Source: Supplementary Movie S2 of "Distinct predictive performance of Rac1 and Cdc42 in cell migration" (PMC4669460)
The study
The authors film the activity of the Rho GTPases Rac1 and Cdc42 in single HT-1080 human fibrosarcoma cells with FRET biosensors. They track the cell edge by image processing and use statistics to ask how local GTPase activity relates to local edge movement and to movement of the whole cell.

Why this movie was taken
It is an example of the raw Rac1 recordings. The cells express the biosensor Raichu-Rac1, which localises to membrane, and were plated on collagen-coated glass in medium with 10% serum, with no drug treatment described. Colour is the FRET/CFP ratio: red is high Rac1 activity, blue is low. In this display, brightness follows the fluorescence intensity, so colours in very dim pixels are less certain. Single panel, widefield, 60x objective, one image per minute; the printed clock (hours:minutes:seconds) runs from 00:00:00 to 02:00:00. The file has about two frames per distinct image. Scale bar 10 µm.

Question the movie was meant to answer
Where and when does Rac1 activity change in the cell, and how does this relate in space and time to changes in the cell's outline and position?

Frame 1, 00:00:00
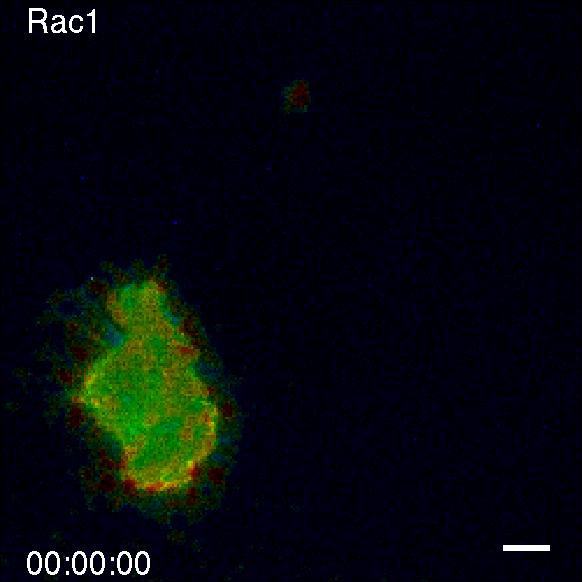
This HT-1080 fibrosarcoma cell is a single migrating cell on collagen, and the movie asks how Rac1 switching at its membrane relates to edge movement. In other work, GEFs load Rac1 with GTP and GAPs turn it off; active Rac1 recruits the WAVE complex, Arp2/3 then builds branched actin, and the growing network pushes out a lamellipodium. Serum growth factors and integrins gripping collagen can both feed this switch. Raichu-Rac1 carries Rac1 and a domain that binds its active form, so its FRET/CFP ratio reports the local GEF-GAP balance at the membrane rather than actin itself.

At the start the cell is already spread and asymmetric, about 45 µm long, with a broad body tapering to a narrower lobe. Rac1 activity is intermediate through most of the body and higher in a thin band along the rounded margin of the broad end, with a weaker band on one flank. This suggests a cell with a polarised Rac1 pattern, the broad end probably being a protrusive front, though one frame cannot show direction. The rim is also brighter, perhaps from folded or ruffling membrane. Patches in the dim halo around the cell are too faint for their ratio to be trusted.

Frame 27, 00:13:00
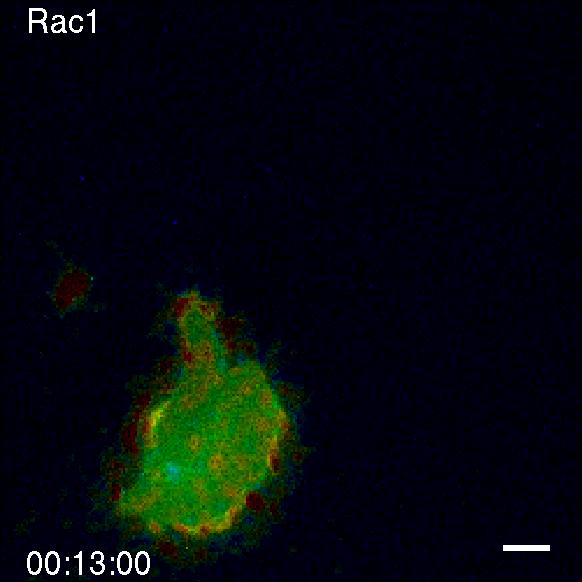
The cell is moving toward its broad end and across toward its more convex flank, so the broad end does act as a front. Its margin advanced about 10 µm, fairly steadily, with Rac1 raised along much of it, consistent with Rac1-driven branched actin renewing a lamellipodium there. The convex flank, also banded, moved outward about 15 µm. With no fixed landmark, some drift could add to these distances.

At the opposite end, the original lobe was lost within four minutes and the shoulder beside it became the new one. That lobe briefly carried high Rac1 at its tip, then dimmed and thinned into a neck, probably a tail held by adhesions as the body pulls away.

Rac1 does not simply mark advance: from about 8 minutes a short, intense band sits on the other flank, which is drawing inward. Perhaps a ruffle folds back there, or Rac1 is active where contraction outweighs actin growth.

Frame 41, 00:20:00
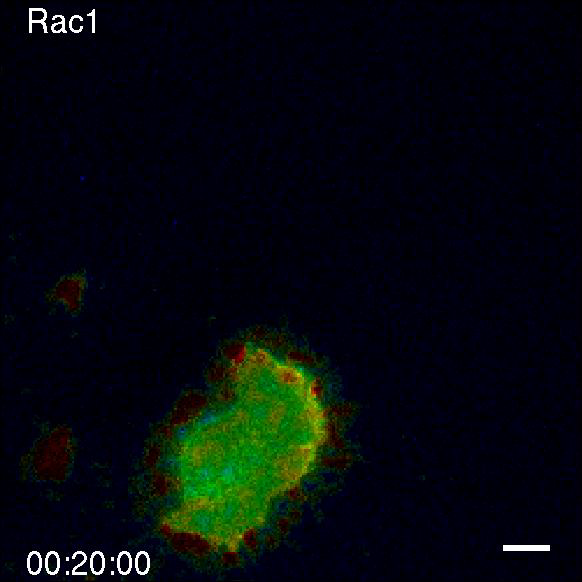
The cell has let go of its tail and is turning its front toward the convex flank. The thin tail held until about 14 minutes, shortened at 15 and was gone by 16. That abruptness fits adhesions giving way under actomyosin tension, though neither is labelled. The edge where the tail had joined then read low for Rac1, as expected where a rear contracts with little branched actin growth.

From 16 minutes the Rac1 band on the convex flank grew longer and stronger, reaching round to the shoulder beside the lost tail. This flank moved out about 8 µm while the broad end gained only about 3 µm and its band became patchy. Probably Rac1 activation and WAVE-Arp2/3 assembly are concentrating on the flank; release of the tail may have helped, but timing alone cannot show that.

The short band on the opposite flank faded by 16 minutes as that side kept retracting, so Rac1 there was transient. A dim neighbouring object barely moved, so drift explains little of this.

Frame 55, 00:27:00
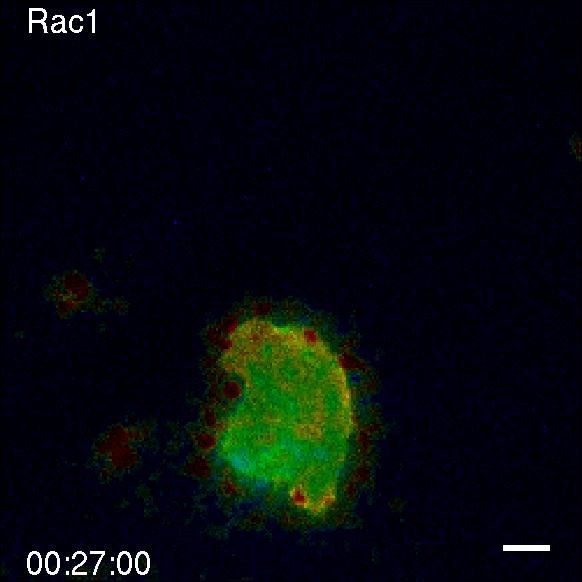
The cell has nearly reversed its polarity: the broad end, its first front, is now being pulled in as a rear, while the convex flank and the shoulder beside the lost tail lead. Both leading edges moved out about 6 µm under a nearly continuous band of high Rac1, and Rac1 is now raised well behind the shoulder margin too, consistent with wide lamellipodial growth.

The old front's outer corner carried a brief, intense Rac1 band at 21 minutes, but it dimmed and the corner collapsed, fastest between 23 and 26 minutes. The retracting margin now has the cell's lowest Rac1. Probably the new front outcompetes the old one for GEFs, WAVE or membrane while RhoA-myosin contraction takes over there, though none of these is labelled.

One small lobe with high Rac1 at its tip stayed put as the edge beside it withdrew; it may be an adhesion-held remnant or a small ruffle. The distant dim object hardly moved, so this is not stage drift.

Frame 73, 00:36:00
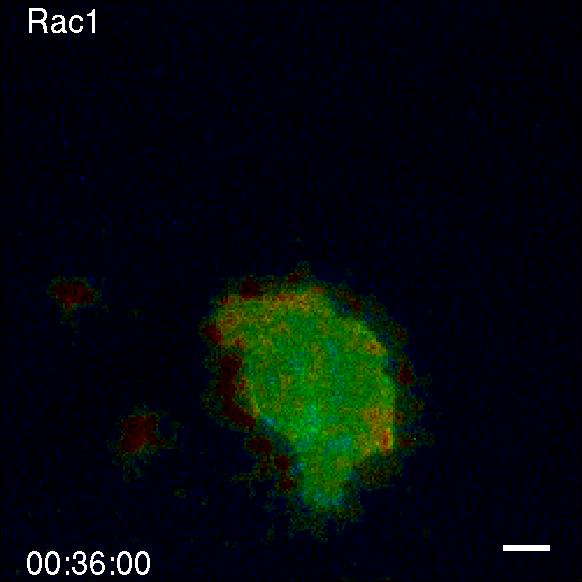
The cell has completed its reversal and made a new tail from its old front, while the convex flank and the shoulder still lead, gaining about 9 and 6 µm. The small Rac1-high lobe was not just a passive remnant: its tip crept outward about 3–4 µm until 34 minutes, probably as a weak leftover protrusion, while the old front collapsed around it into a stalk. Its Rac1 signal shrank to a thin cap and by 36 minutes was low, as the tip pulled back about 5 µm. That order resembles the first tail's, and fits loss of Rac1-driven actin growth letting contraction win, though two cases cannot prove cause.

On the flank, the long Rac1 band broke into patches from about 33 minutes, then concentrated at the corner beside the tail, which bulged outward. The shoulder margin kept a broad Rac1-high zone. Flank stretches with only moderate Rac1 also advanced, so edge movement does not need peak activity at every point; earlier activation or neighbouring actin growth may carry them.

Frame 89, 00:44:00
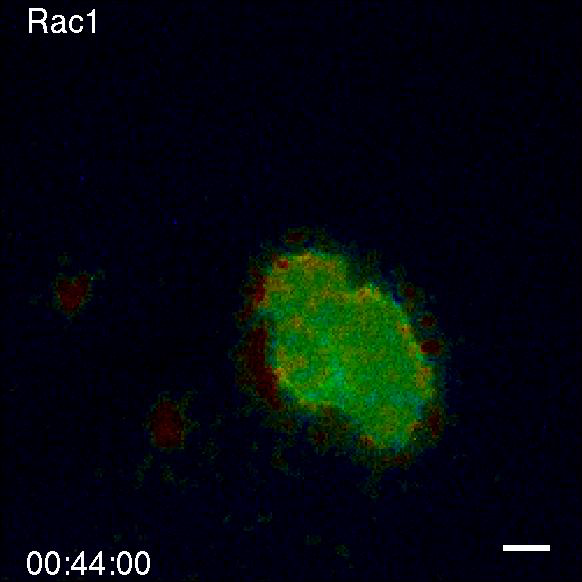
The cell has released its second tail and split its new front into two lobes, one from the shoulder and one along the flank. The tail held at 37 minutes, shortened by 38, when its base had the cell's lowest Rac1, and was gone by 40. This repeats the first tail's release and again fits adhesions yielding to contraction.

The shoulder's middle pushed out about 8 µm as a rounded lobe with Rac1 raised at its rim, while its outer corner sharpened and was drawn in. A cleft opened between this lobe and the flank, which advanced about 8 µm, so actin growth probably now runs from two competing sites.

The corner beside the tail kept a strong Rac1 band and bulged until about 41 minutes, then dimmed and its tip drew back slightly. A band beside the cleft strengthened at 42 but was patchy by 44. The opposite, retracting edge also carried a thin Rac1-high rim, so local activity still does not dictate advance. The more distant dim object stayed put, arguing against drift.

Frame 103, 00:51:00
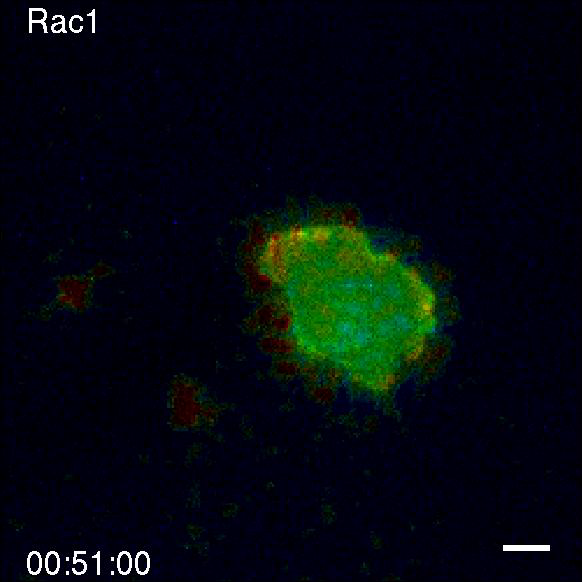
The cell has turned the corner beside its last tail, recently a Rac1-rich protrusion, into its new rear, and both front lobes are moving away from it. The corner was drawn in by about 12 µm, some 11 µm of it between 45 and 48 minutes. It entered this interval without its earlier Rac1 excess: its rim was no higher than the body at 44 minutes and had the cell's lowest Rac1 by 47. Rac1 therefore faded before the fast withdrawal, although the tip was already creeping back, so the order fits loss of Rac1 letting contraction win without proving it. This time no long tail formed, and the cell became more compact.

The shoulder lobe advanced about 5 µm and the flank beside the cleft about 7 µm. The flank's Rac1 band became nearly continuous at 47–48 minutes, then concentrated at its outer bend by 51. The cleft became shallower, so the two growth sites now act more like one broad front than strict competitors. The shoulder's outer corner, drawn in earlier, now carries high Rac1 and stands out as the side below withdraws, perhaps a renewed ruffle.

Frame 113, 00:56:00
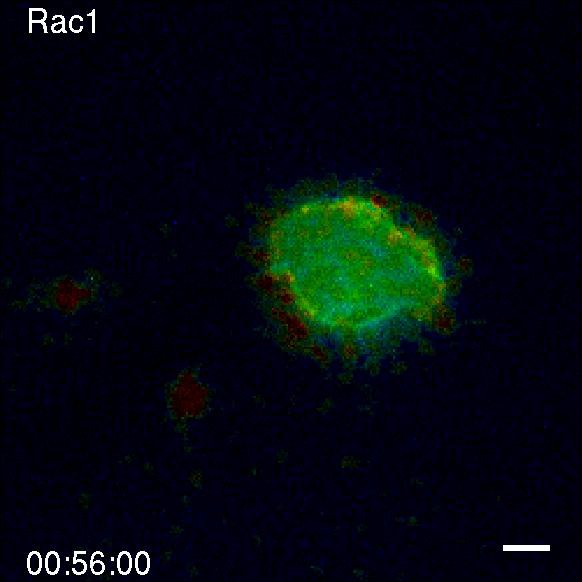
The cell has merged its two growth sites into one broad front and drawn in the rear behind it, becoming shorter and rounder. The shoulder and flank each advanced about 6 µm, while the cleft between them largely filled in. This supports one continuous front over two competing lobes, probably because branched actin growth joined across the gap. Rac1 stays raised along this front but in shifting patches, and at 56 minutes is highest at the shoulder's crest and along the flank.

The rear tip was pulled in by about 13 µm. It still carried a Rac1-high spot at 52 minutes, was low and narrowed by 53, then withdrew fastest after 54. Here the drop came before the main retraction, though some withdrawal had begun, so it may have helped contraction win. A low-Rac1, slightly concave margin remains.

The shoulder's outer corner bulged until 54 minutes with high Rac1, then dimmed and pulled back slightly: another short-lived protrusion. A Rac1-high patch persists on the withdrawing side below it.

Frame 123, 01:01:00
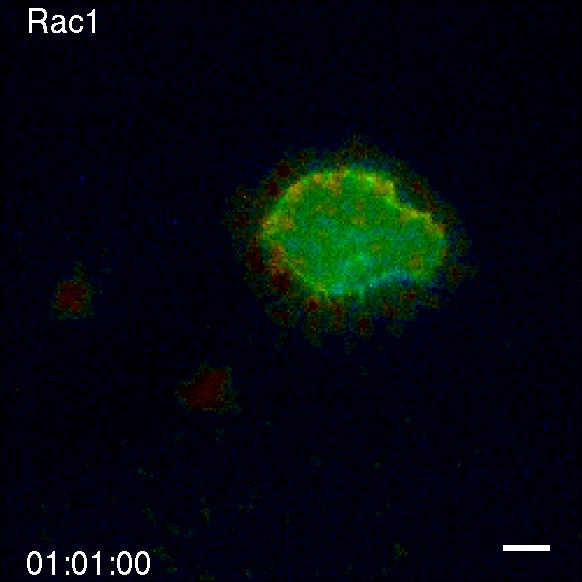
The cell is now moving as a unit, its front and rear shifting almost in step at a little over 1 µm per minute with no new tail. The shoulder's crest advanced about 6 µm while the rear, low in Rac1, was drawn in about 7 µm. This is what steady actin growth in front and matching contraction and adhesion release behind would produce, although only Rac1 is reported. The distant dim object stayed put, so this is real movement.

Rac1 shifted within the front. The flank's strong band at 57 minutes shrank toward its outer bend, while activity spread along the shoulder's outer side, reaching well behind the edge at 60 minutes. That side bulged out about 3 µm, so protrusion renewed where it had recently faltered.

From about 59 minutes the cleft between shoulder and flank sharpened again because it lagged slightly behind the crest, so their earlier merger was only temporary. The rear beside the flank became more concave, with the cell's lowest Rac1 along it, perhaps a margin under tension between adhesions.

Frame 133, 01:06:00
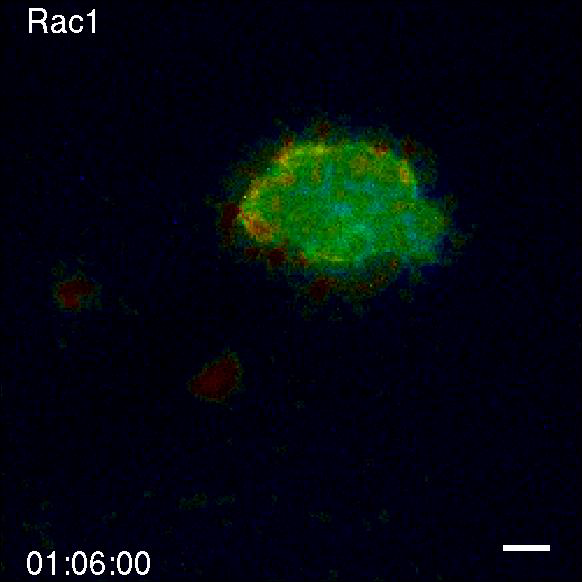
The cell is narrowing its front to the shoulder and demoting the flank, a former leading edge, to a trailing side lobe. The flank's outer bend kept advancing at about 1.5 µm per minute until 64 minutes, then stopped and slipped back by 66. Its Rac1 rim faded earlier: clearly above the body at 61 minutes, near body level by 63, and below it by 65, leaving a dimmer lobe. Loss of Rac1 thus came a minute or two before the stall, as expected if actin growth runs down once its activator is gone, though one case cannot prove cause. Dimming probably means less stacked membrane, as in a flatter lobe with fewer ruffles.

Meanwhile the shoulder's crest advanced about 6 µm and widened by about 5 µm beside the cleft, where a Rac1 band peaked at 64 minutes. Its outer corner pushed out about 4 µm into a point, with Rac1 high well behind its tip from 64 minutes, so branched actin growth is probably renewing there.

The main rear kept pace, drawn in steadily by about 6–7 µm. A notch deepened between it and the flank lobe, suggesting that the lobe is held by adhesions, perhaps as a future tail.

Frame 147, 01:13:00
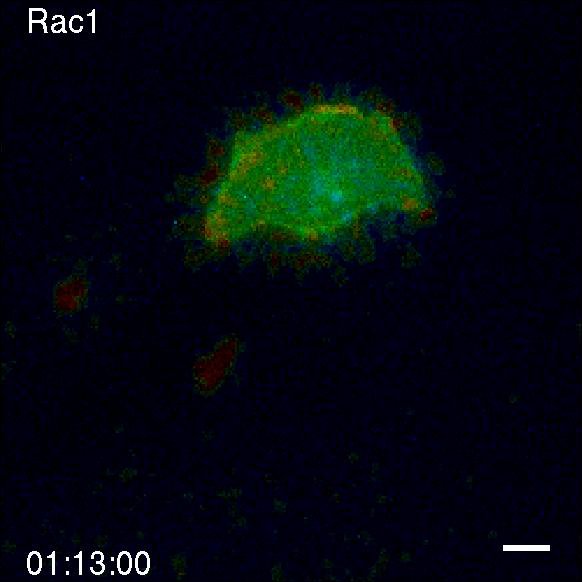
The cell has pulled in its flank lobe and spread into a half-moon, with a broad curved front and a rear that trails between two corners. The lobe narrowed at 67 minutes with the cell's lowest Rac1 along its rear side and was largely absorbed by 69, so my guess that it would become a tail was wrong. Its adhesions probably yielded before it could stretch.

The shoulder's crest advanced about 8 µm and the rear followed by about 6 µm. The outer corner extended steadily by about 8 µm, sideways and slightly rearward, with Rac1 raised well behind its tip at 69–70 minutes and along its outer side at 72. Branched actin growth there is probably widening the cell rather than driving it forward. Rac1 along the crest stayed patchy, with a strong band at 73.

By 72–73 the rear is concave on either side of a central bulge, as expected if contraction spans adhesive corners. The cell-wide ratio dip at 72 reversed within a minute, with the halo also lost, so it is probably an imaging effect.

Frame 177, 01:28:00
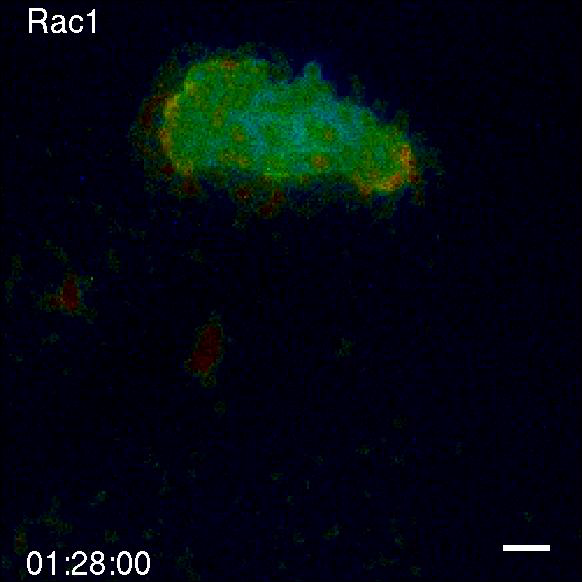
The cell has given up its forward crest and stretched sideways, with two opposed Rac1-high fronts. First it became compact: both trailing corners were drawn in by 80 minutes. Meanwhile Rac1 concentrated on the side of the front above the corner that was Rac1-rich at 73 minutes, and that side pushed out about 14 µm by 88.

The opposite side had a ragged, low-Rac1 margin as it withdrew about 6 µm by 80 minutes. It carried only a small raised patch at 83 and a strong band at 85, and had re-extended about 6 µm by 88. Most of the advance followed the rise, consistent with renewed Rac1-driven branched actin growth.

The crest narrowed to a knob that crept forward until about 85 minutes, then shrank with low Rac1, perhaps because the ends now win the shared actin machinery. The rear was drawn in about 11 µm despite a Rac1 band on its bulge at 78 minutes. The cell lengthened from about 40 to 55 µm, so the ends now probably pull against each other.

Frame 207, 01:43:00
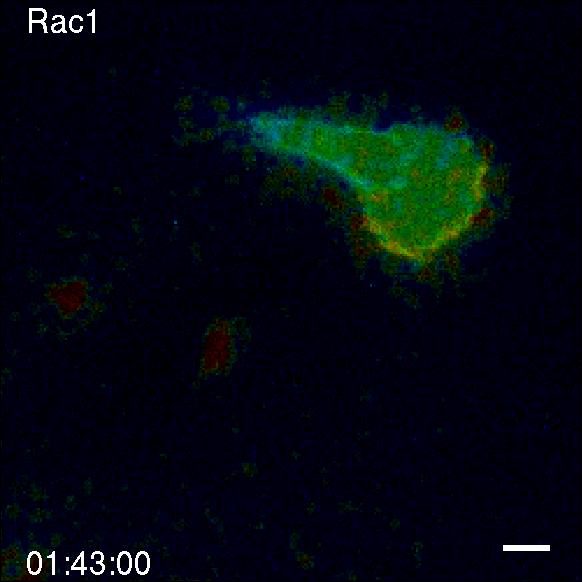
The cell has resolved its tug-of-war: the narrower end becomes the sole front and the broader end collapses into a tail. The broader end still extended about 4 µm until 93 minutes, but its Rac1 band had largely faded by then, and it stalled and narrowed. Its main withdrawal came later, about 16 µm between 100 and 103 minutes, of which some 11 µm fell in the single minute from 101 to 102. Loss of Rac1 clearly preceded this fast retraction, with the lag probably set by adhesions that held until tension broke them; the abrupt release fits that.

Meanwhile the narrower end widened and advanced about 15 µm outward and 15 µm toward the former rear side, keeping Rac1 along its margin; by 103 a strong band lines the leading corner. Probably sustained branched actin growth let it win.

As the ends separated, the cell stretched to roughly 67 µm with a thin neck, supporting mutual pulling; the rear then collapsed toward the front. Cell-wide low ratios at 91, 95–97 and 99–100 minutes coincide with halo loss, so are probably imaging effects; at 98, with the halo present, the broader end was still low relative to the body.

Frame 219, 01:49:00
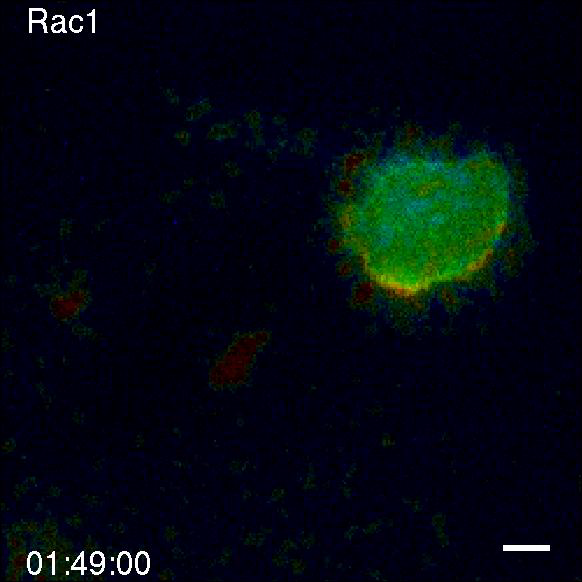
The cell has taken in its third long tail and become a compact, single-fronted migrator. The low-Rac1 tail was drawn in at about 6 µm per minute, shrank to a spur at 106 minutes and was essentially absorbed by 107. This is faster than the front moves, as expected if adhesions yield and stored tension recoils, though myosin and adhesions are unlabelled. Faint specks along its former path may be retraction fibres left behind, but are too dim to be sure.

The front advanced about 6–7 µm, roughly at right angles to the tail, while the opposite low-Rac1 margin withdrew by a similar distance, becoming notched by 108. Rac1 thus marks the new axis: its band curved almost continuously around the front at 107, and by 109 had become strongest at the leading crest while the rest of the front stayed raised. The side where the tail had joined pushed out about 3 µm along its lower part once the tail was gone, with raised Rac1 there, so actin growth may be widening the front.

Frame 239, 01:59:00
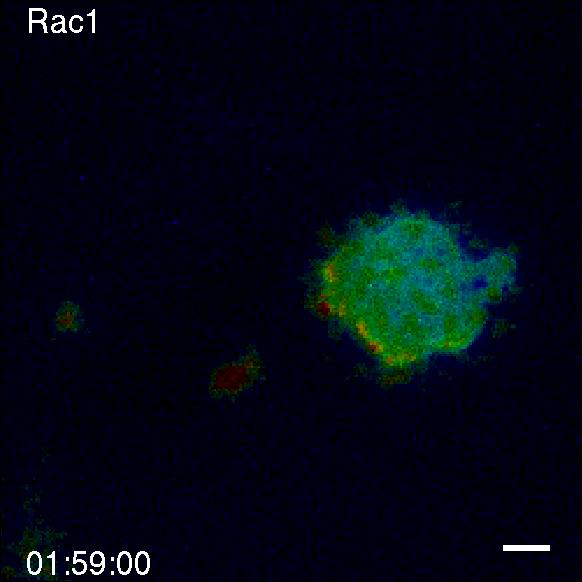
The cell keeps its new axis as one compact migrator, its front steering gradually toward the side where the last tail had joined. The leading crest advanced about 15 µm and the low-Rac1 rear about 13 µm, both at close to 1.4 µm per minute. That fits steady branched actin growth in front, balanced by contraction and adhesion release behind.

Rac1 redistributed along the front. The former tail side moved out about 5 µm, and by 117 minutes a Rac1-high band of varying strength ran from it past the crest. The opposite end of the front pushed out about 3 µm and still had a small Rac1-high patch at its corner at 115 minutes. By 117 the patch was gone and the corner had stalled; by 119 it was a dim, low-Rac1 lobe on a thin, gapped neck as the body withdrew around it. Probably it is held by adhesions after losing actin growth, resembling earlier demoted fronts.

The cell-wide ratio and halo dropped together at 110–112 and again from 115, recovering only at 113–114. That is probably an imaging effect, so Rac1 levels here can be compared only within a frame.

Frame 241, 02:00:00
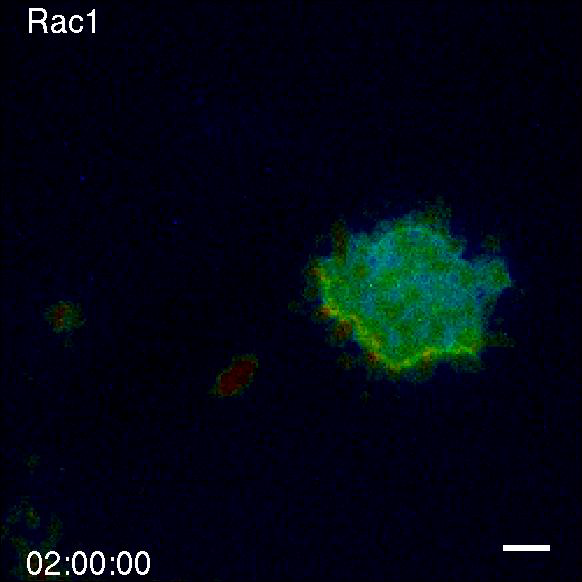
The cell ends the movie still travelling on its new axis, with Rac1 again in an almost unbroken band along the whole front. The band runs from the former tail side around the leading crest to the corner below the low-Rac1 lobe. A minute earlier it was weaker in a stretch between crest and corner, but it had been almost as continuous at 116–118 minutes, so that break was brief. This points to actin growth sustained along one front, with local fluctuation, rather than to separate sites joining for the first time. In this minute the crest gained about 1 µm, the former tail side 1–2 µm and the corner about 2 µm, while the rear drew in 1–2 µm. One minute cannot show whether Rac1 rose before the edge moved.

The lobe still has low Rac1 and drew in only about 1 µm; its neck is fuller and the gap has largely closed. This weakens my reading of a remnant thinning into a tail, and its fate stays open.

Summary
Active Rac1, made by GEFs and removed by GAPs, recruits WAVE and Arp2/3 in other work to build the branched actin that pushes an edge outward. Here only Rac1 is reported; actin, myosin and adhesions are inferred. The cell kept moving for two hours by repeatedly choosing a new Rac1-high front and withdrawing the old one. Its broad end led first, and its tail was lost by 16 minutes. It then reversed, with its former front becoming a second tail, released by 40 minutes. Two lobes formed and merged by 56, and the cell travelled compactly at about 61. By 88 minutes it had stretched between two opposed Rac1-high ends. One won, and the other collapsed at 100–103 and was absorbed by 107. The cell then moved on a new axis at about 1.4 µm per minute, ending with an almost unbroken Rac1 band along its front. Its turns left it only about 60 µm from its start, although its centre covered roughly 160 µm.

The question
The movie answers this partly. Spatially it is fairly clear: Rac1 was usually raised in shifting bands along advancing margins and low along withdrawing ones (61, 88 and 120 minutes), and moved to the new front at each turn. There were exceptions: Rac1-high retracting edges at 8–13, 44 and 78 minutes, and flank stretches with moderate Rac1 that advanced around 36. In other work Rac1-GTP also peaks as retraction is fastest and may restrain it [PMC8942371]. In time, Rac1 rose before most of the re-extension at 85–88. It faded before three losses of a front: by 43 before the fast withdrawal at 45–48, by 63 before the stall at 65, and by 93–98 before the collapse at 100–103. The lag ranged from about a minute to several, and slow withdrawal sometimes overlapped the fading. One cell, one image per minute and no perturbation cannot give a general lag or causality.

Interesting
Former fronts often became tails or remnants (36, 51 and 103 minutes). Their adhesions may outlast Rac1 activity, holding the edge until tension breaks them; about 11 µm of the last tail came in within one minute. The sequence is well seen; the mechanism is a guess. Imaging paxillin and myosin light chain with Rac1, with and without ROCK inhibition, would test it.

Two opposed fronts coexisted near 88 minutes before one won. They may compete for shared actin machinery or through membrane tension, which limits secondary fronts in neutrophils [PMC4900667]. I am confident of the contest, but not of its basis. Local photoactivation of Rac1 at one end, while measuring Rac1, WAVE and tension at the other, would test this.

The body's ratio drifted down until about 80 minutes and then roughly levelled, and the edge bands' ratio fell at least as much. That gives no sign of Rac1 becoming more confined to the front; acceptor bleaching or changing background could explain it. From 72 minutes the whole cell's ratio also dropped in many single or grouped frames together with the halo, including the last six minutes, so the low body at 120 should not be read as biology. A binding-dead sensor and bleaching controls would separate these.

